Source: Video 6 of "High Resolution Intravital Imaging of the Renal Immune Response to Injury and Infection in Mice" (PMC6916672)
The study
The authors hold the exposed left kidney of a living, isoflurane-anaesthetised mouse still under a gentle vacuum window, and film immune cells in the superficial cortex by confocal microscopy, in unchallenged kidneys and after light injury or bacterial infection.

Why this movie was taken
It is part of the description of resident mononuclear phagocytes in the kidney without injury or infection. The mouse is C57Bl/6J; cells are labelled by antibodies injected into a vein about 30 min before the start. Red: blood vessels (anti-CD31). Green: F4/80-positive mononuclear phagocytes (anti-F4/80). Magenta: neutrophils (anti-Ly6G). Single panel, 40x objective. The printed clock (h:min:s) runs from 00:00:00 to 01:16:40, about 17 s per distinct frame; the caption gives a recording rate of 0.3 frames per second. Scale bar 50 µm. Later frames have a streaked band at the top edge, which the paper does not explain.

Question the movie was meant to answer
How do the F4/80-positive cells and their extensions behave over time relative to the capillaries and tubules of the unchallenged kidney?

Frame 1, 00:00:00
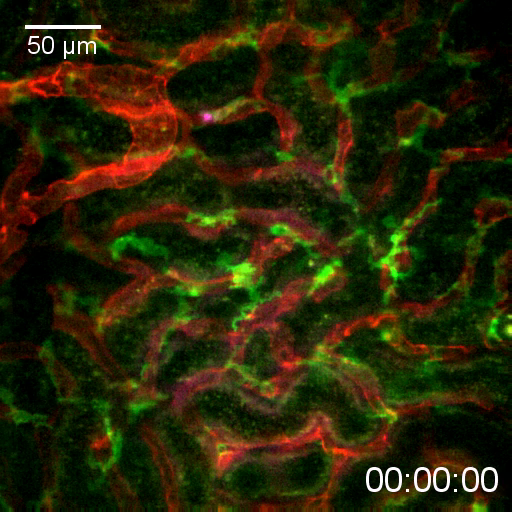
The superficial renal cortex is a tight packing of tubules, with peritubular capillaries and a thin interstitium threaded between them. The tubule epithelium reclaims filtered water and solutes and the capillaries carry them away. In other work, resident mononuclear phagocytes in this interstitium sample material crossing the fenestrated endothelium and help start immune responses. Here the tubules are unlabelled and appear as dark, faintly speckled bodies outlined by CD31-positive capillaries. One vessel is much wider, about 30 µm, with fine CD31 lines that are probably endothelial junctions; it may be a small vein.

F4/80-positive cells lie in the gaps between tubules, mostly along capillaries. Several are irregular or branched, with processes following vessel walls, and one near the lower left partly encircles a capillary. Because the antibody was given intravenously, their labelling means it reached them within about 30 min, either through the capillary wall or at processes exposed to blood; this frame cannot separate these routes.

Only one compact, bright Ly6G-positive spot stands out, in or against a capillary beside the wide vessel, probably a neutrophil. Fainter Ly6G haze along some capillaries may be circulating antibody. This sparse picture fits an unchallenged kidney. The film will test whether phagocyte bodies stay put while their processes move.

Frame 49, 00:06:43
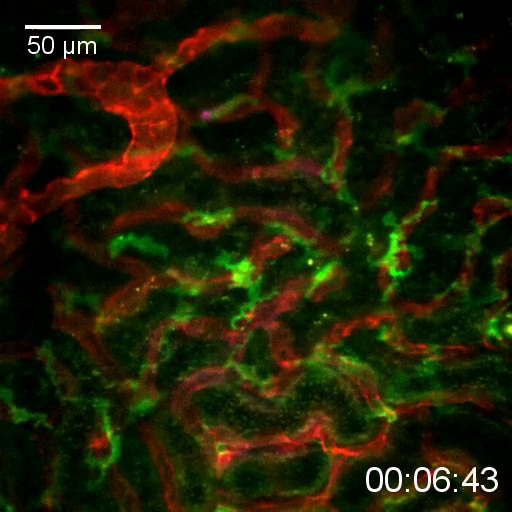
The resident phagocytes are holding their positions: over nearly seven minutes, F4/80-positive bodies stay beside the same capillaries and tubules, and their main branches keep their paths. The cell partly encircling a capillary keeps its grip, and the long process following a capillary from the branched cell at right remains in place. This argues against crawling or patrolling on this timescale and fits anchored interstitial cells. Smaller edges and puncta differ, but whole vessel segments also fade or sharpen, so a slight focus shift could explain these; process movement is not yet shown.

That shift probably also reveals the wide vessel's wall better: CD31 now outlines a clearer polygonal mosaic, supporting endothelial junctions and a venule or small vein.

A neutrophil passes through once. At 00:06:17 a very bright Ly6G-positive body about 17 by 10 µm fills the capillary at the end of an F4/80-positive cell in the centre of the field, and it is absent about 9 seconds before and after. Such a brief appearance fits a cell carried in the blood, and the neighbouring phagocyte does not visibly respond. The small Ly6G-positive spot beside the wide vessel dims but does not travel, so if it is a neutrophil it is arrested. Ly6G haze also weakens in the capillaries, perhaps through antibody clearance, bleaching or focus.

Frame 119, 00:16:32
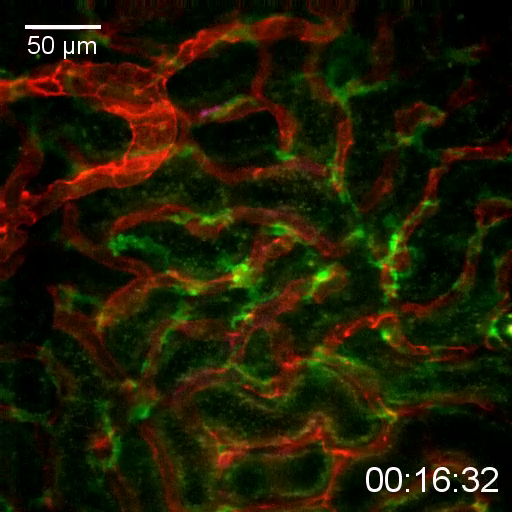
The resident phagocytes remain anchored: over another ten minutes, F4/80-positive bodies keep to the same capillary bends and tubule gaps, and none crosses to a neighbouring vessel. The central branched cell now seems to have lost much of its spread and its curled process along the capillary, but this is not convincing retraction. That process fades and returns within the interval, in step with a bright punctum beside it, probably autofluorescent tubule material. Capillary segments and patches of F4/80 elsewhere also sharpen as others dim, so the tissue is probably drifting through a thin optical section. Any real process movement must be slower or smaller than this.

The small Ly6G-positive object keeps its place in or against the same capillary, alternating between a compact spot and a short streak along it. This supports an arrested neutrophil, perhaps squeezed lengthwise in the lumen, although antibody stuck to the wall is possible. One other Ly6G-positive body, faint and about 8 µm across, appears for a single scan at 00:12:26 between two capillaries near the upper right edge; it is probably a passing neutrophil partly out of focus. None accumulates, so the tissue still looks unprovoked.

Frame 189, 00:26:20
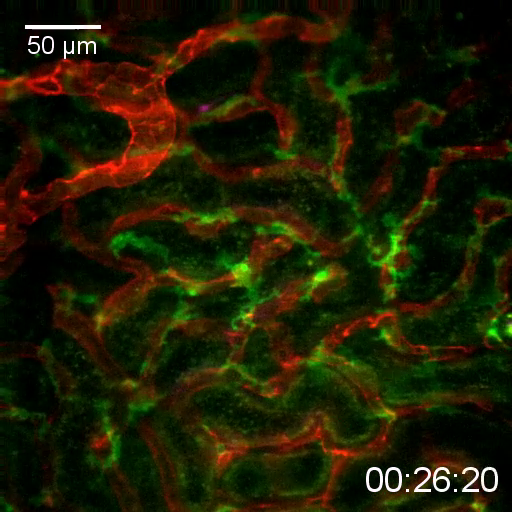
The resident phagocytes now give the first, still modest, evidence of moving their processes while keeping their bodies anchored. The branched cell on the right-hand capillary has had a small process cupped around a rounded profile, perhaps a capillary cut across, since early in the film. That cup now closes to nearly a ring by about 00:24, and from about 00:25:30 a brighter bulb marks its free end, while the cell body and adjoining vessel keep their positions. This is remodelling of an existing process rather than a wholly new extension, and slow focus drift could still contribute. The central cell's curled process also becomes distinct again beside its capillary, supporting the earlier view that it had not truly retracted. Actin-driven probing of the interstitium would fit such local reshaping, but the frames do not show what is being sampled.

A neutrophil also calls briefly. At 00:20:20 a compact Ly6G-positive body about 7 µm across lies in a capillary at the lower left; it is still there one scan later and then gone, while the vessel walls hold steady. The small Ly6G-positive object near the wide vessel persists and ends as a compact spot, now lying a little off the tip of the F4/80-positive strip it first touched. Ly6G haze fades further inside several capillaries, consistent with antibody clearance or bleaching. No neutrophils gather around the reshaping cell.

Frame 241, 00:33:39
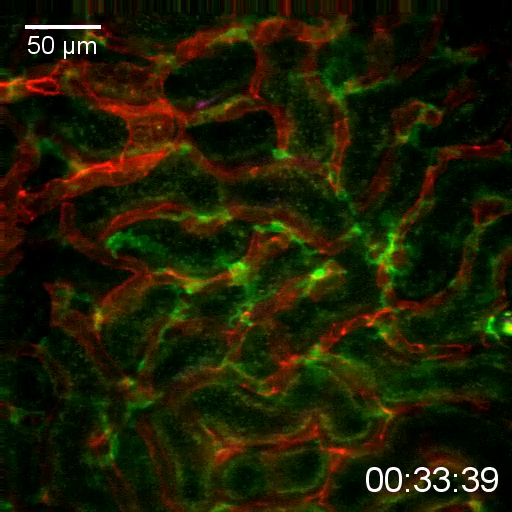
The resident phagocytes stay anchored while at least one reshapes its edge. The broad, arched F4/80-positive cell in the tubule gap below the wide vessel becomes more lobed and sends a short projection, about 3 µm, from its upper edge by about 00:30:30; roughly half of this is withdrawn again by the end, while the capillaries around it look almost unchanged. This probably reflects actin-driven ruffling. The hook on the right-hand branched cell persists, then becomes less distinct.

That late change, and the thinning of the central curl, need caution: in the last minute or so the wide vessel also loses its CD31 mosaic and looks narrower as other capillary segments appear. A depth shift explains this better than retraction or vasoconstriction.

The small Ly6G-positive object disappears for one scan at about 00:27:40 and again at about 00:32:20, each time returning within about 9 seconds at the same site and nearly the same shape. This fits one object moving briefly out of the section, or a lapse in its detection, better than successive neutrophils pausing there. A true visitor is seen elsewhere: at 00:31:27 a bright Ly6G-positive body about 14 by 7 µm lies in a capillary loop at the right edge, absent in the scans before and after. No neutrophils accumulate around the phagocytes.

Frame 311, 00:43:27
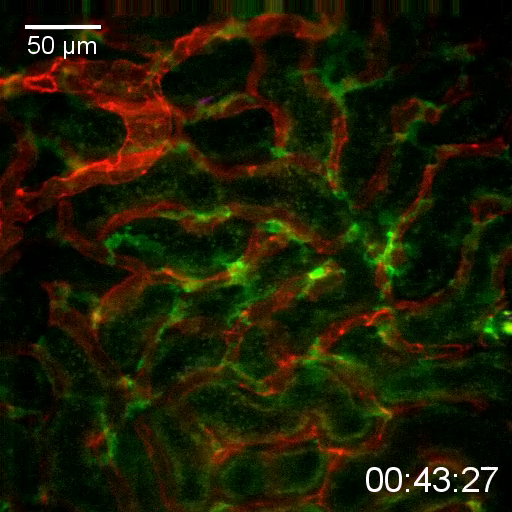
The resident phagocytes keep their bodies fixed while one advances a process. At the blunt end of the arched F4/80-positive cell below the wide vessel, a small tip lengthens by about 5-6 µm between roughly 00:36:30 and 00:40, near 1.7 µm per minute, and then holds until the end, lying over the near edge of the capillary beneath it. A finer projection on the opposite edge shrinks by about 00:35 and grows out again by about 00:40. The flanking capillaries keep the same outline throughout, so this is better evidence for true extension than the earlier ruffling, though a branch rising into the optical section remains possible. Actin polymerisation probably drives it; overlap with the capillary suggests contact but one section cannot prove it. The other phagocytes keep their positions and main branches.

At 00:38:46 the tissue around the wide vessel jumps to another depth for one scan and is back about 9 seconds later, while the lower part of the field, including the arched cell, is hardly affected. The steady growth of the tip is not explained by this.

A neutrophil appears for one scan at 00:34:58, stretched to about 19 by 5 µm inside a narrow capillary at the lower left, as expected for a cell squeezing through. The small Ly6G-positive object near the wide vessel fades to a thin streak and now lies about 6 µm from the strip whose tip it first touched. No neutrophils gather near the extending process.

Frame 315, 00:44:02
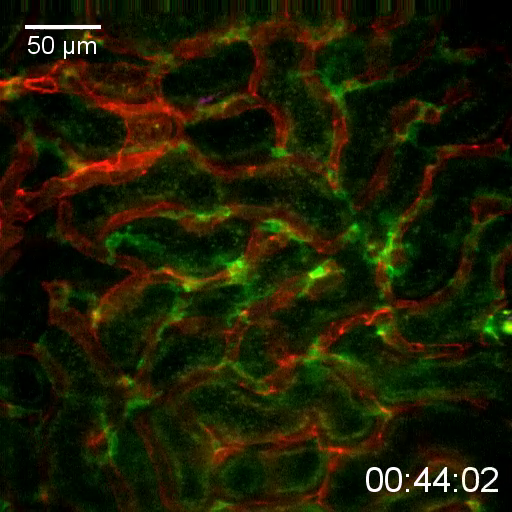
The resident phagocytes show no convincing movement over these 35 seconds. F4/80-positive bodies and main branches keep their places, and the arched cell retains both its lengthened tip toward the capillary and its fine projection on the opposite edge. The tip's survival shows that the extension is not just momentary flicker, but the interval is too short to reveal further growth at its earlier pace of several minutes.

The peritubular capillaries and wide vessel change abruptly at the end. CD31-positive wall above the wide vessel and along the uppermost capillary arc fades, while other vessel walls and tubule outlines appear nearby. Several structures changing together within one scan fits a small tissue displacement in depth, perhaps from breathing or settling, better than vasoconstriction. The arched cell's thinner-looking sheet at that moment is therefore not evidence of retraction.

The Ly6G-positive streak stays at its capillary, consistent with one arrested neutrophil, and no others join it.

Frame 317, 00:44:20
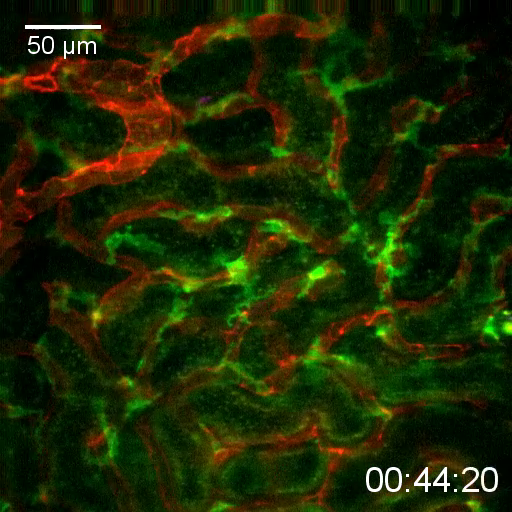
The cortex settles back to its earlier depth within about 18 seconds, and the resident phagocytes come through unchanged. CD31-positive wall returns first along the uppermost capillary arc, then around the upper part of the wide vessel, whose junctional lines sharpen again. Such a quick, shared recovery supports the earlier reading of a brief tissue displacement and makes vasoconstriction followed by dilation unlikely.

The F4/80 signal also brightens by about 45% across the whole field in these two scans, tubules and background included, while CD31 and Ly6G do not. No cell could cause this; it is almost certainly a change in detection or display. The central cell's curled process and other fine branches therefore stand out more without having grown or returned, and the curl can still be followed, dimmer, before the step. The arched cell keeps its lengthened tip and the fine projection on its opposite edge through both changes, which strengthens the case that these are lasting structures; no further growth is visible.

The Ly6G-positive streak stays at the same site with little change, and no other neutrophils appear.

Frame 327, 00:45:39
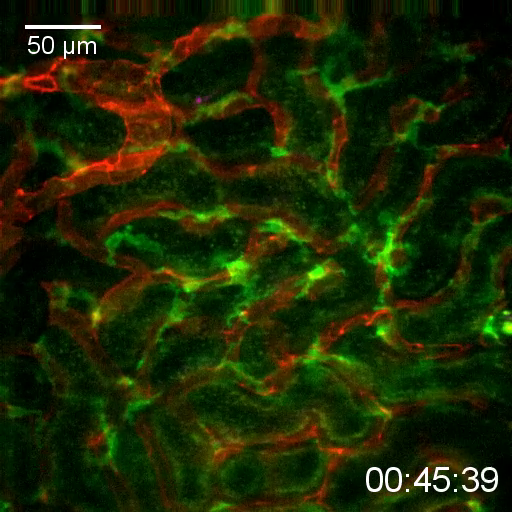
The resident phagocytes show no convincing migration or new process growth over these 79 seconds. With the CD31-positive capillaries and wide vessel now holding a nearly constant outline, this is a fairer test than the preceding depth shifts. F4/80-positive bodies stay at their capillaries, and the arched cell keeps its shape, including the lengthened tip, so any further advance is too slow to resolve here. The right-hand branched cell still wraps processes around a rounded CD31-positive profile, probably a capillary cut across; that would keep its membrane close to the vessel wall, though the frames do not show uptake. The central cell's curl becomes less distinct, but its history of fading and returning argues against calling this retraction.

The Ly6G-positive object condenses from a faint streak into a compact spot, displaced only about 3 µm along its capillary. This fits an arrested neutrophil changing shape or creeping slightly, although a small depth change could do the same. No other neutrophils gather, so the tissue still looks unprovoked.

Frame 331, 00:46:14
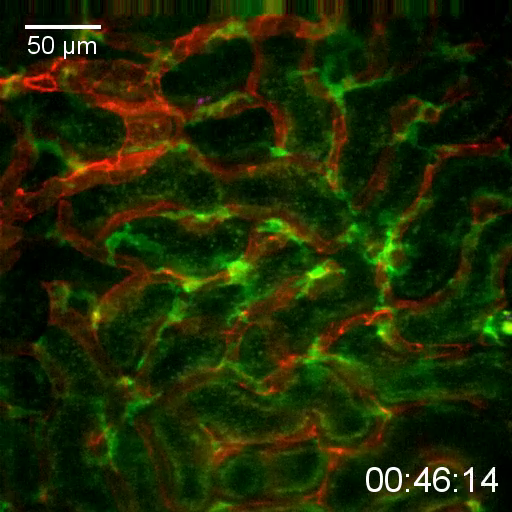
The resident phagocytes stay anchored through another brief tissue displacement. For one scan at 00:45:56, the upper cortex moves in depth: the wide vessel loses its CD31 mosaic and deeper or shallower capillaries and tubule edges appear. Everything returns by the next scan, about 9 seconds later, and F4/80-positive bodies resume the same outlines. The arched cell keeps its lengthened tip throughout, so no new growth or retraction is evident. I earlier suggested breathing, but mice breathe far faster than these isolated jolts; an occasional deep breath or body movement is a better guess.

The Ly6G-positive object changes from a compact spot to a paired, slightly elongated form along its capillary. It remains visible during the displacement, so it probably spans some depth, and it stays elongated after the vessel walls return. Depth alone therefore explains this less well than an arrested neutrophil changing shape, though two small labelled pieces remain possible. No others gather.

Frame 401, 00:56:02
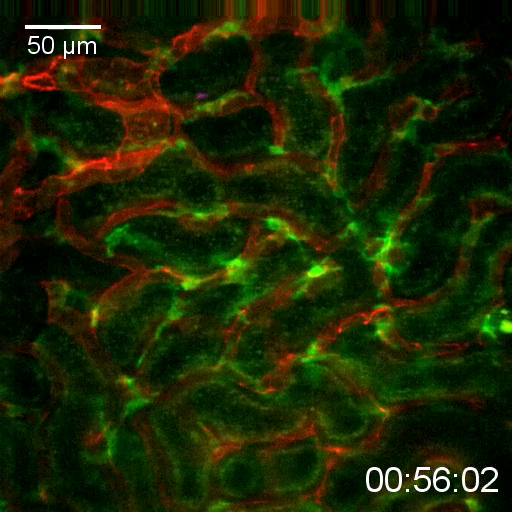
Neutrophils are visiting the cortex while the resident phagocytes stay anchored, and one now appears to be caught travelling. After a compact Ly6G-positive body shows for one scan at 00:50:46 beside a capillary on the right, a streak about 24 µm long with a brighter head lies along the capillary that runs above the arched F4/80-positive cell at 00:51:13. It shifts about 9 µm by the next scan; 9 seconds later a compact body sits about 65 µm further along the same vessel and stays there until 00:52:14. At 00:52:32 a brighter body is at the branch below the wide vessel, beside another F4/80-positive cell, and it is gone by 00:52:58. One neutrophil moving in stops and jumps would explain most of this, though several cells are possible. The surrounding CD31-positive walls hold steady, so a depth shift is unlikely. No gathering follows, which fits routine intravascular traffic.

The arched cell begins to draw in its lengthened tip: it shortens by about 4 µm between roughly 00:50 and 00:55:30, more slowly than it grew, with the flanking capillaries almost unchanged. Its upper edge stays drawn out into lobes at the same time, so the cell is reshaping rather than simply sinking out of focus. The long-lived Ly6G-positive object remains near its capillary and ends as a short streak, unlike the visitors.

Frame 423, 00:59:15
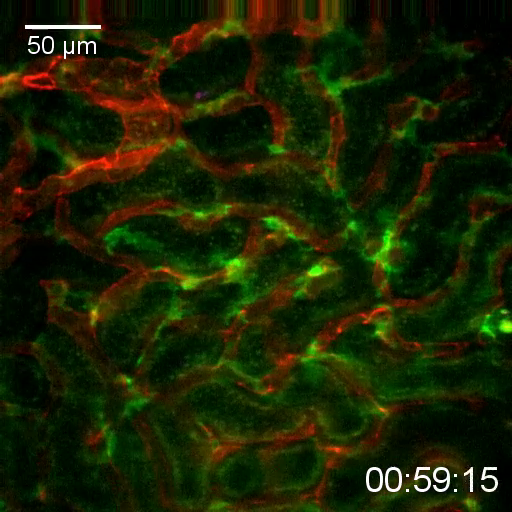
The resident phagocytes stay anchored through another three minutes, and no F4/80-positive body leaves its capillary or tubule gap. The right-hand branched cell keeps its processes around the neighbouring CD31-positive profiles. This continued hold fits interstitial cells that survey by adjusting their edges rather than by patrolling.

The arched cell goes on withdrawing its tip, by a little over 1 µm here, and ends with a short hook instead of the long process it had before, while the flanking capillaries and the wide vessel's outline barely move. Slow retraction through actin turnover is the likeliest cause; the change in this interval alone is small enough that a slight depth change could contribute.

The Ly6G-positive object goes from a short streak to a fainter, more compact spot at the same site, consistent with one arrested neutrophil. No further visitors are evident, so the burst of neutrophil sightings a few minutes earlier did not lead into recruitment.

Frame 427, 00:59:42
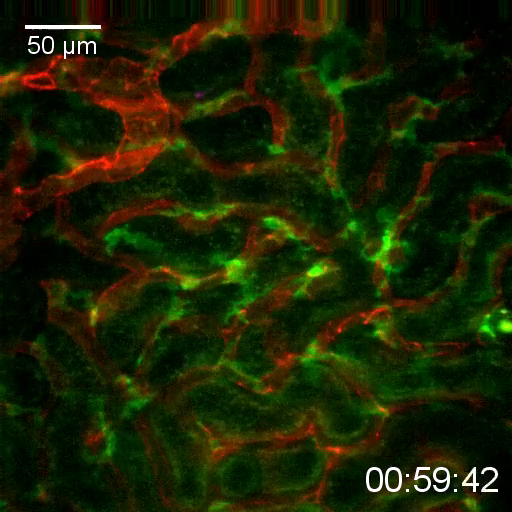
The resident phagocytes stay anchored while the cortex moves in depth again, this time without fully settling back. At 00:59:33 the endothelial junctions of the wide vessel sharpen and its lower edge bulges outward, while the capillary running down to the left of the arched F4/80-positive cell fades. By 00:59:42 most outlines return, but that capillary is still dimmer than before. Earlier jolts hid the CD31 mosaic, so this one probably brought a different depth of wall into the optical section, closer to the one seen at the start; dilation is unlikely.

The arched cell looks more solid during the shift, yet its tip stays short and hooked. That the long tip does not come back at this different depth makes true retraction likelier, although 27 seconds shows no further change. Branches below the central phagocytes appear abruptly with the displacement and partly persist, so they are probably existing processes rather than new growth.

The Ly6G-positive spot stays at its site throughout, consistent with one arrested neutrophil, and no others join it.

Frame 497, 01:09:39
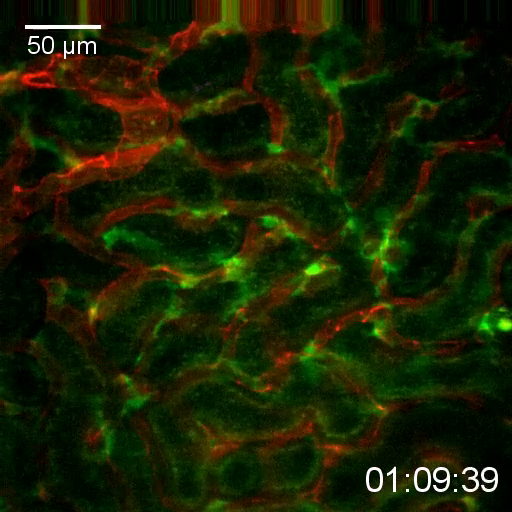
The anchored arched phagocyte finishes drawing in the tip it extended earlier. Its short hook is distinct at 01:01:27, when the wide vessel's CD31 mosaic sharpens in another depth shift; from about 01:03 it shrinks by a further 2-3 µm to a blunt end by about 01:07 and stays so. The flanking capillaries hold fairly steady over those minutes, so retraction is likelier than depth alone. The tip kept its full length for only about ten minutes, and its withdrawal was slower than its growth. Slow actin-driven extension and withdrawal would let a fixed cell survey its surroundings. The branches below the central phagocytes brighten with the shift and fade afterwards, fitting existing processes moving through focus.

A neutrophil stops for about a minute. A bright Ly6G-positive body about 15-19 µm long lies in the capillary bend right of the wide vessel from 01:07:01 to 01:07:53, absent in the scans just before and after, and moves only about 2 µm in that time. Its stretched shape fits a cell arrested or lodged in a narrow lumen before being released, and nothing gathers behind it. The older Ly6G-positive object fades to a broken streak about 8 µm from the strip whose tip it first touched. It has crept only about 0.1 µm per minute and is smaller and far dimmer than this visitor, so it may be a fragment or retained antibody rather than an intact neutrophil.

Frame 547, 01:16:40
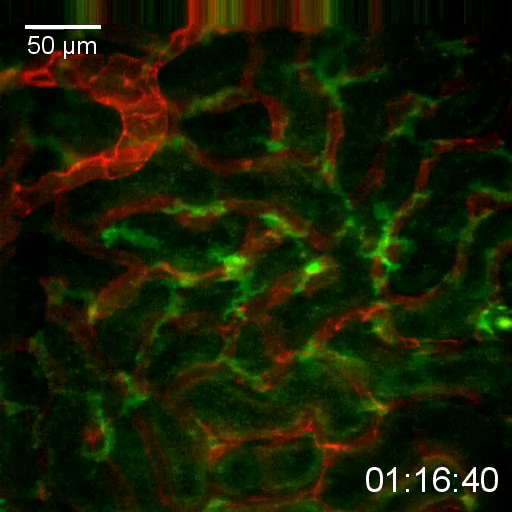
The resident phagocytes finish as they began, with bodies anchored beside the same capillaries and tubule gaps after 77 minutes, while the arched cell still adjusts its edge. Its blunt end regains a short hook from about 01:10 to 01:12:30, but the gain is only about 1 µm and is mostly gone by about 01:14:40, so weak renewed probing is possible and nothing like the earlier extension is seen.

From about 01:13:30 the wide vessel's CD31 mosaic becomes clearer, and in the last half minute or so its curved wall sharpens fully, so another depth of the cortex, similar to that at the start, comes into focus. The branches below the central phagocytes and the loop around the lower-left capillary stand out with it and are probably existing processes.

The long-lived Ly6G-positive object, already barely above background, fades out in the last minute, just before that final shift. Loss of label, bleaching or depth could each explain this, so departure cannot be claimed. No neutrophils gather, consistent with an unprovoked kidney.

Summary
In the renal cortex, peritubular capillaries carry away what tubules reclaim, while resident mononuclear phagocytes sit between the two. Here F4/80-positive bodies stay beside the same CD31-positive capillaries and tubule gaps for 77 minutes. Several wrap or follow vessels with branches whose layout is still recognisable at the end.

Small edges change slowly. The arched cell below the wide vessel raises a short projection by 00:30, lengthens a tip by 5-6 µm between about 00:36:30 and 00:40, holds it for ten minutes, then withdraws it from about 00:50 until 01:07. The right-hand branched cell reshapes a process already cupped around a rounded profile. Actin turnover would explain this, but is not imaged.

Brief tissue displacements (00:38:46, 00:44:02, 00:45:56, 00:59:33) move cells and vessels together in depth, and the F4/80 signal brightens across the whole field at 00:44:11-00:44:20; both can mimic process change.

Neutrophils visit throughout. Ly6G-positive bodies appear in capillaries at 00:06:17, 00:20:20, 00:31:27, 00:34:58, 00:50:46-00:52:49 and 01:07:01-01:07:53, with a faint one at 00:12:26. Most are seen in one or two scans and none stays at one place for more than about a minute. None gather, as expected without a challenge.

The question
The movie answers this for the cell bodies and, for one cell, for its extensions. It shows clearly that F4/80-positive bodies neither migrate nor patrol. The first and last frames show this best, because the wide vessel's curved wall and the loop around the lower-left capillary appear in both, suggesting similar depths. The central cell's curl and the right-hand cell's branches also recur.

The arched cell is the main evidence for moving extensions. Its tip advances at about 1.7 µm per minute and retracts more slowly, while the flanking CD31-positive walls keep nearly the same outline. This agrees with other live imaging, in which renal mononuclear phagocytes probe their surroundings with dendritiform processes (PMC4556034), but the probing seen here is slow and limited. In one optical section, extension cannot be fully separated from depth change. The tip overlaps a capillary edge, but contact or sampling of its contents is not shown.

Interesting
1. Ly6G-positive objects behave in two ways. The visitors pass or stop for under about a minute, and at 00:51-00:53 one appears to move along a capillary in jumps of up to about 65 µm between stops. In steady-state glomeruli, adherent neutrophils also stay only minutes, about 3.5 on average (PMC10909409). The long-lived object beside the wide vessel is different: only about 5 µm across, fading to background, and creeping about 9 µm away from an F4/80-positive strip over 75 minutes. It could be a retained neutrophil, since another film of this study shows a Ly6G-positive cell at one site in views 50 minutes apart, or a fragment or antibody deposit. Faster z-stacks in a neutrophil reporter mouse with a plasma dye would test it.

2. The F4/80-positive cell at the right edge adjoins a very bright rounded body for most of the film. That body is bright in the CD31 channel as well as the F4/80 channel, which favours autofluorescent material, though engulfed debris or another cell is possible. The association is clear; engulfment is a guess. Spectral imaging without antibody and a lysosomal marker would distinguish these.

3. Ly6G haze in several capillary lumens falls by about 80% or more by 00:33:39, yet F4/80-channel rims remain around the lower tubules. Antibody may clear from plasma while some leaks into the interstitium or binds there. Confidence is low, since bleaching and autofluorescence could contribute and the field-wide F4/80 brightening prevents comparing rims before and after 00:44. Isotype controls and a genetic phagocyte reporter would test it.

